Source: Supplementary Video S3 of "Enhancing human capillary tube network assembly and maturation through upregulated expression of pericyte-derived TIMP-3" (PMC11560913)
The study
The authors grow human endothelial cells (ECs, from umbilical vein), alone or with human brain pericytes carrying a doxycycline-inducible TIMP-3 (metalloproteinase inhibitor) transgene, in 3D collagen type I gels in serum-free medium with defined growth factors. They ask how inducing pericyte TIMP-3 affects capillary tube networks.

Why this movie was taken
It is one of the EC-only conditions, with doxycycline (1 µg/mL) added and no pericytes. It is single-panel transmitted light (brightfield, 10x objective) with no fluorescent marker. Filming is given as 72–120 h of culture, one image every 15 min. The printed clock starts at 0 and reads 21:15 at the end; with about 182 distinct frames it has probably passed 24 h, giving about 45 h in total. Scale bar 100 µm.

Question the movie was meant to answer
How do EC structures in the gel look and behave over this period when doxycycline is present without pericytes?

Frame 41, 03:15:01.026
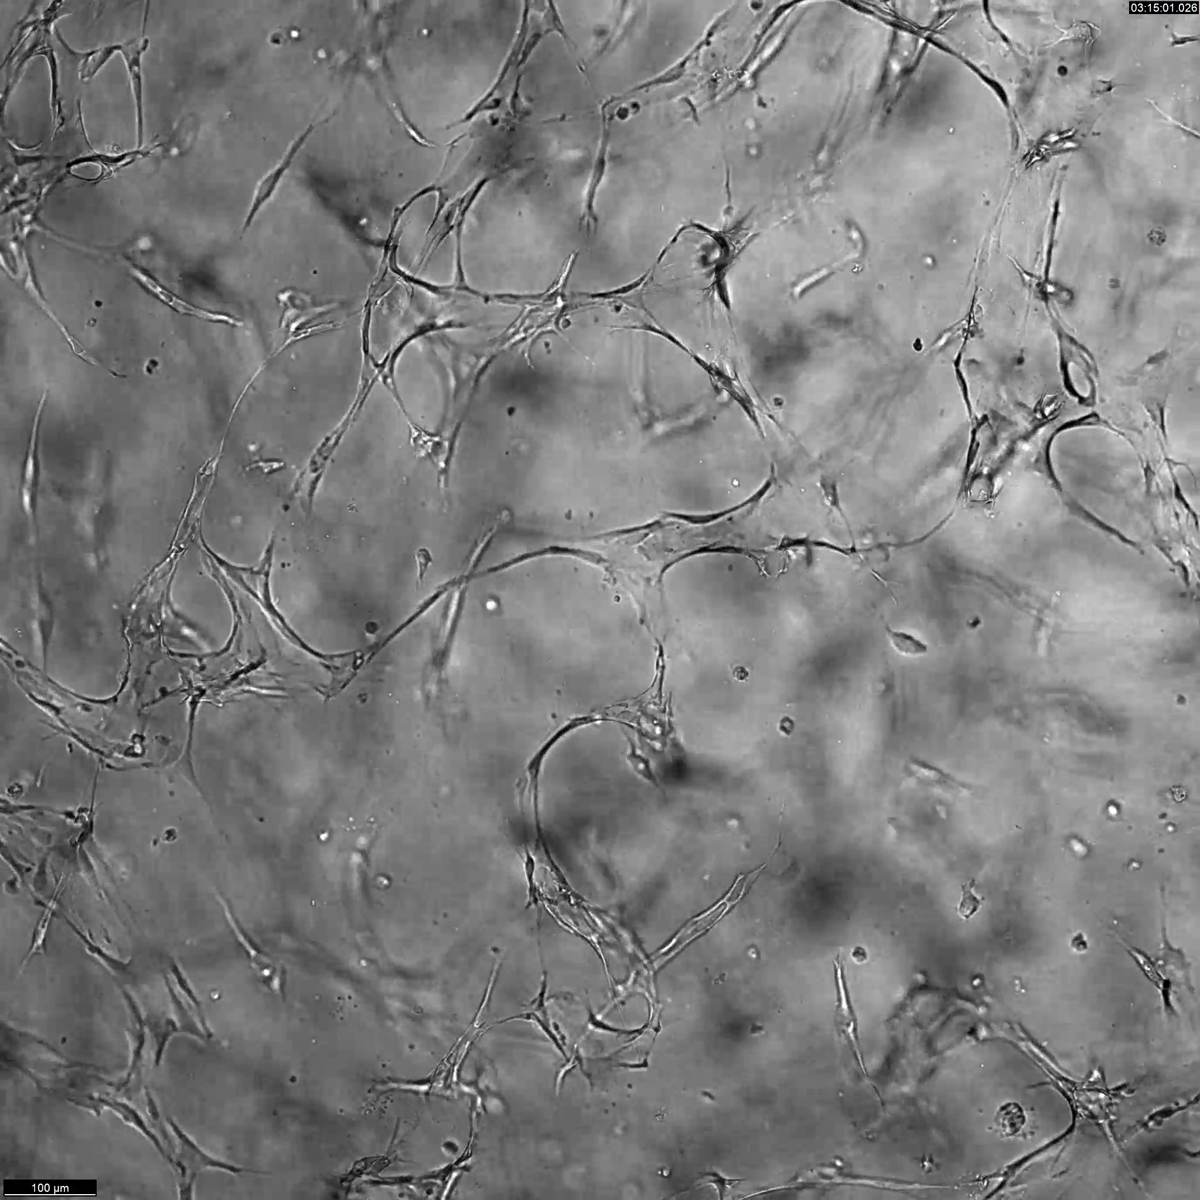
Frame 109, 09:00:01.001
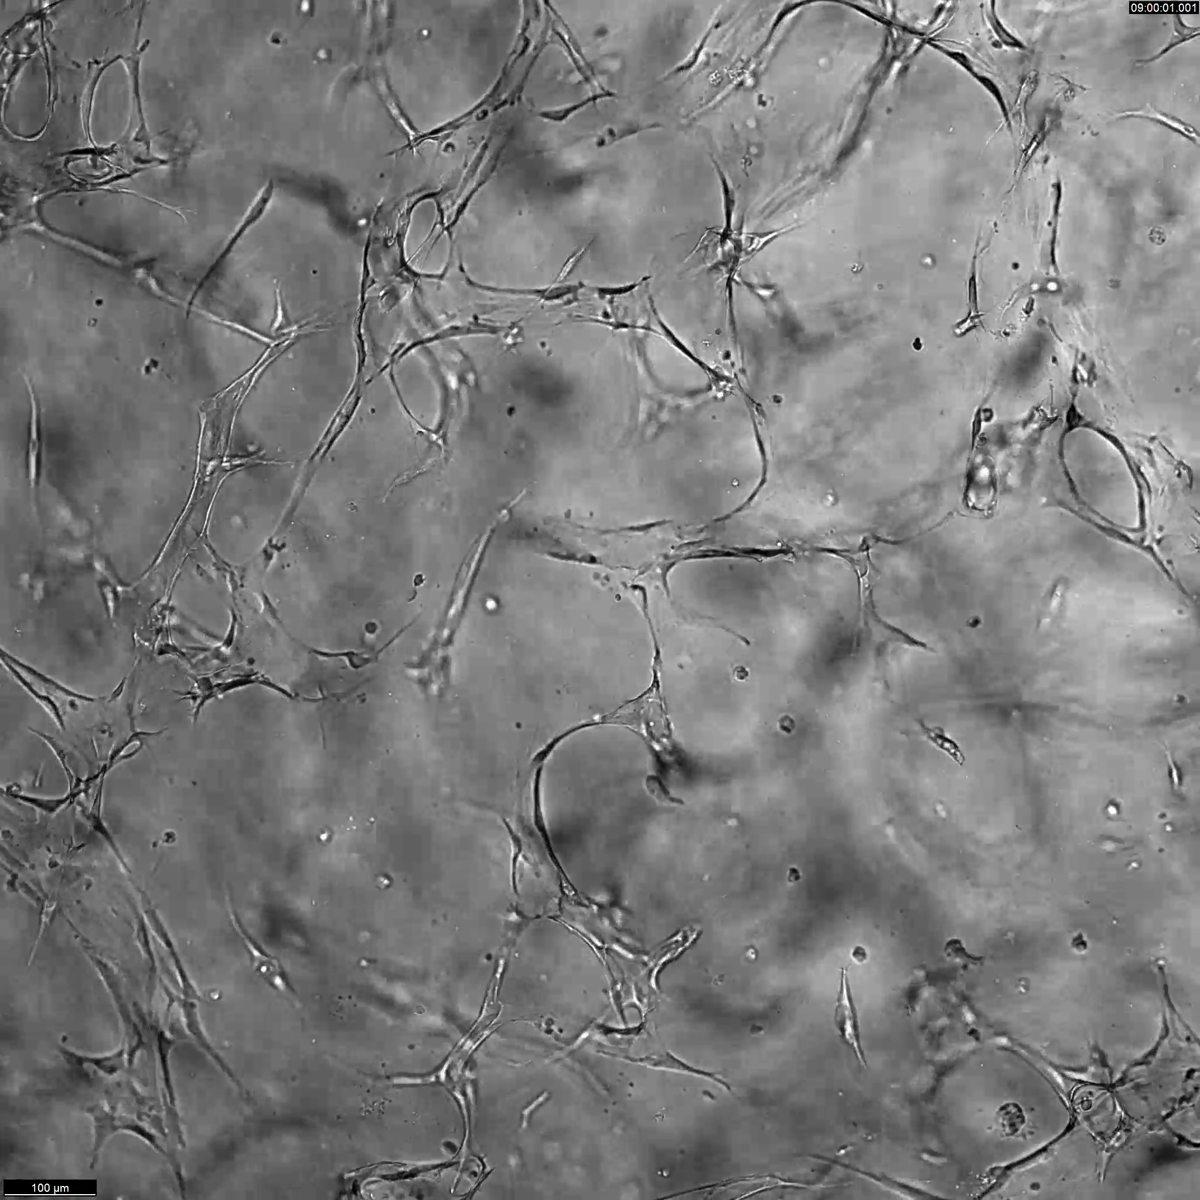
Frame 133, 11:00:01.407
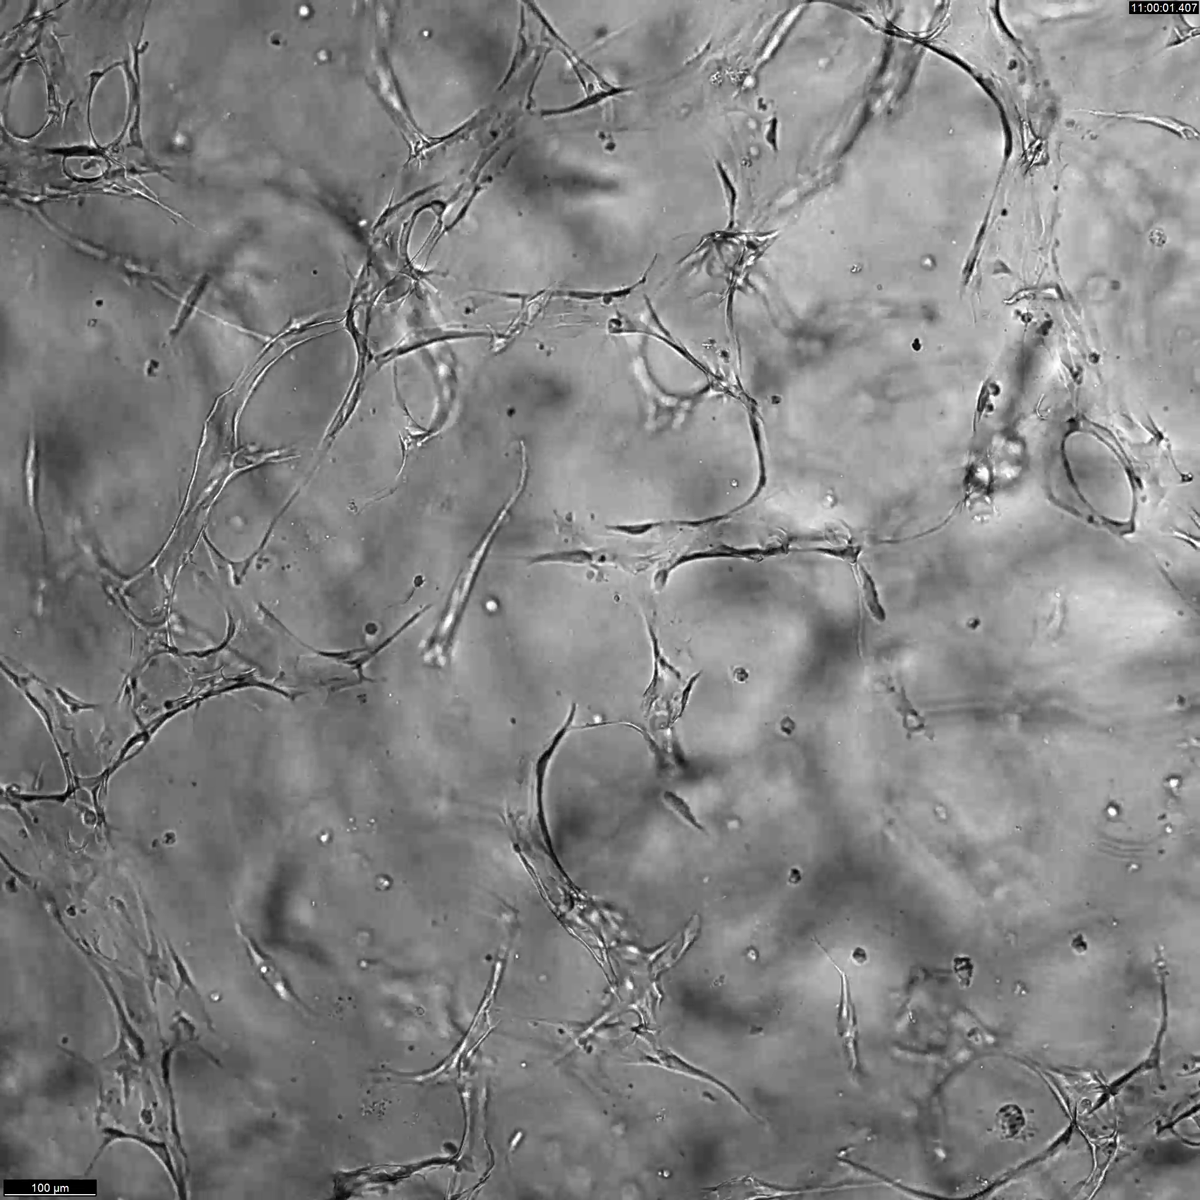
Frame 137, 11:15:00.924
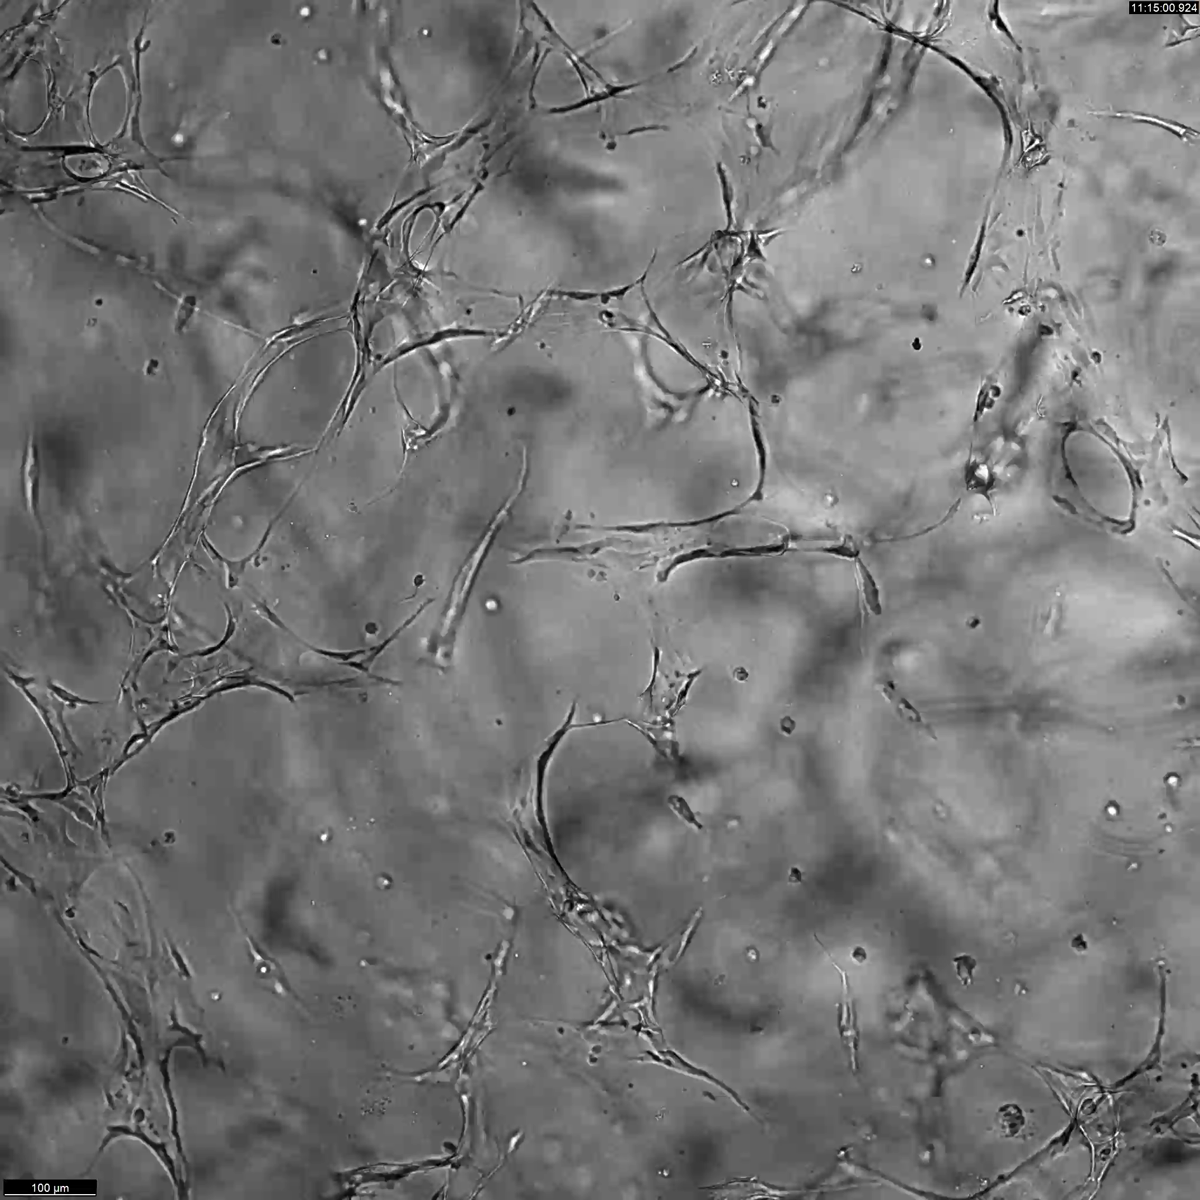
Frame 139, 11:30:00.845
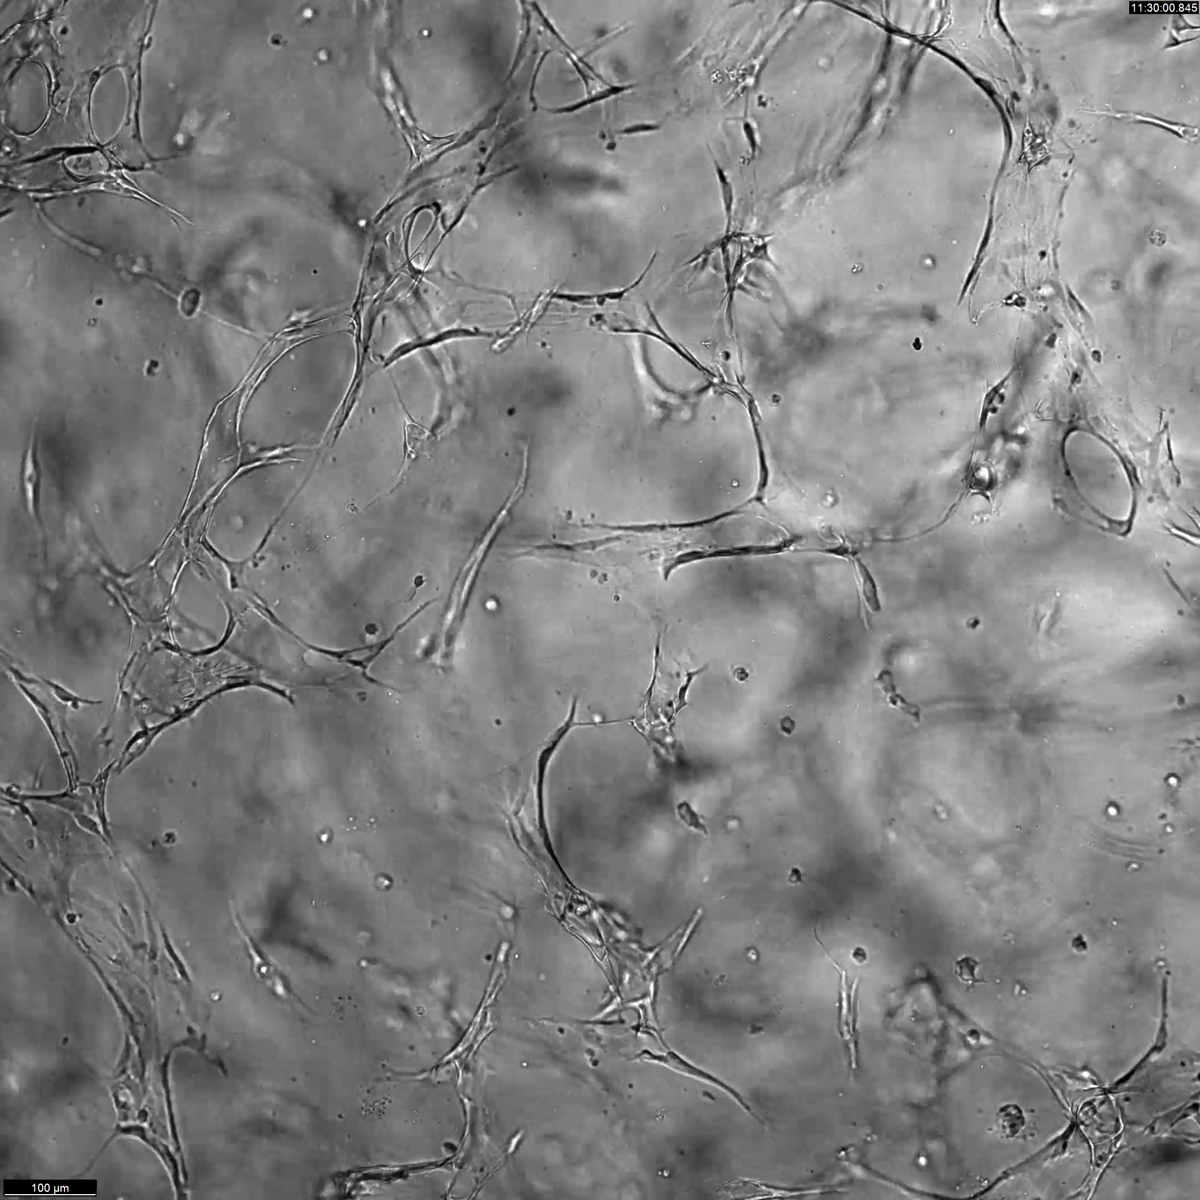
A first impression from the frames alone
The late far-right oval grows from a small loop at a strand tip that stays at one site for about 42 h. Seen: by frame 32 (about 2.6 h) the lower end of the right-hand strand carries a small closed loop, roughly 20 by 55 µm by eye. A loop or bright-centred body stays at almost the same place in the later panels (41, 47, 63, 125, 156, 187-263, 280-427) and becomes the sharp oval of roughly 60 by 100 µm that lasts to the end. Most of the enlargement seems to come after about 28 h. The notes treat the oval as a structure that appears late, and miss its origin. Inference: a blind strand end may have seeded an expanding lumen or cyst that outlived nearly every link around it. Between about 9 and 16 h focus is poor and granular bodies overlap the site, so continuity is likely but not certain.

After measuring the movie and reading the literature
Fixed vessel opening slowly widens as neighbour closes
In a gel of human endothelial cells without pericytes, one small oval opening beside a vessel strand stays in place and roughly doubles its width over about 45 hours, which fits the known widening of such vessels, although nobody has shown that the opening is a hollow lumen.

Endothelial cells grown in collagen without pericytes make tubes that go on widening. The question was whether one late oval in this movie grew from a small loop seen near the start, and whether it is an expanding lumen at a blind strand end.

What cannot be settled comes first. No lumen dye, z-stack or cell label exists, so a hollow interior, a closed wall and the mechanism are untested. Interior brightness was tried and did not separate fluid from gel.

The link from loop to oval holds for this one site (1 of 1). Drift is negligible. A loop is assembled beside the right-hand strand by frames 25-31 and a structure remains there to the end. Kymographs show an almost fixed left wall and a right wall that moves outward; width goes from about 27 to 58 µm. Hand ellipses rise from about 965 to 5,650 µm2. About two thirds of the gain comes after 27 h, as the first reader said, but growth begins earlier and dips between about 18 and 27 h.

Other parts need changing. The lower rim opens and is rebuilt again and again. It is not plainly a blind end: a strand runs past it and an out-of-focus band joins from the upper right. A sharper oval about 110 µm to the right is a different object and does the opposite, shrinking from about 5,000 to 74 µm2 by frame 325 before it is lost.

The likeliest explanation, about 65%, is ordinary tube widening seen obliquely. The source paper reports EC-only tubes of about 36 µm and progressive widening; the group's review says EC tubes without pericytes keep widening and describes proteolytic tunnels. Two of five other movies hold one by-eye candidate each, one of them not steady; absence in the co-cultures was not properly tested. A ring of cells around solid gel remains possible, about 20%. In Video4 such a ring closes around a fixed particle, but another large oval in the main movie does not obviously shrink, so growth alone does not rule a mesh out. Focus change may add to the apparent size.

The finding is real in outline: a single time-resolved example of a behaviour already reported as an average. The less expected feature, a site that persists while its rim is rebuilt, is seen once; I give the idea that the gel cavity holds the place about 8%. Figure 5 was not opened.

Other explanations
R1. Ring or arch of cells around solid collagen (a mesh), about 20%. For: such rings exist; one in Video4 closes around a particle that stays fixed inside it. Against: the site has a layered wall joined to out-of-focus tube, and the two meshes I followed (main x~1090, Video4 lower right) shrink. That argument is weak: another large dark-rimmed oval at the top of the main movie is present at frames 360 and 545 without obvious shrinkage (not measured). Not excluded.
R2. Focus or section change through a tilted funnel, about 10% as main cause, likely a partial one. For: focus varies at the site and the upper arch rises while the lower edge stays. Against: fixed debris stays registered and the walls separate over many hours.
R3. Early loop lost and replaced, about 5% for the whole site. Against: side walls run through the kymograph. For: the lower rim is repeatedly lost and rebuilt, so exchange of individual cells is likely.
R4. Closed cyst at a blind tip (first reader's idea), under 10% and overlapping with the main reading. For: rounded lower pocket with vesicles and an attached round body late. Against: open rim and apparent tube connection.
R5. Doxycycline effect, under 5%: the paper reports no difference in EC-only cultures; not measured here.

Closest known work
Nearest: PMC9441561 (passages opened): EC tubes without pericytes continue to widen and shorten; matrix-free guidance tunnels made by MT1-MMP. Same system, same direction.
PMC11560913 (source): the same as end-point averages.
PMC10706262 (passages opened): zebrafish vein-plexus pillars and meshes formed partly by lumen expansion; meshes grow or shrink. Closest for the shrinking neighbour, but in vivo.
PMC11767722: seen in search only, not opened.
What is left as new: one opening followed in time, with its rim breaking and re-forming. That is one example (1 site), and it extends a known behaviour rather than adding a new one.

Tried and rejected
My earlier draft said growth was not mostly after 28 h; rechecking the numbers in checks reverses that. Polar contour: direction usable, size jumps between rims. Automatic upper-wall track: fails before about 20 h. Interior brightness as lumen-versus-gel test: below the gel at 10-20 h and above it later, unstable with focus, no conclusion. Flood-fill area of the neighbour: several frames leak with no value, frame 193 is out of sequence; 217-325 fall steadily except one leak. Clock does not give culture age.

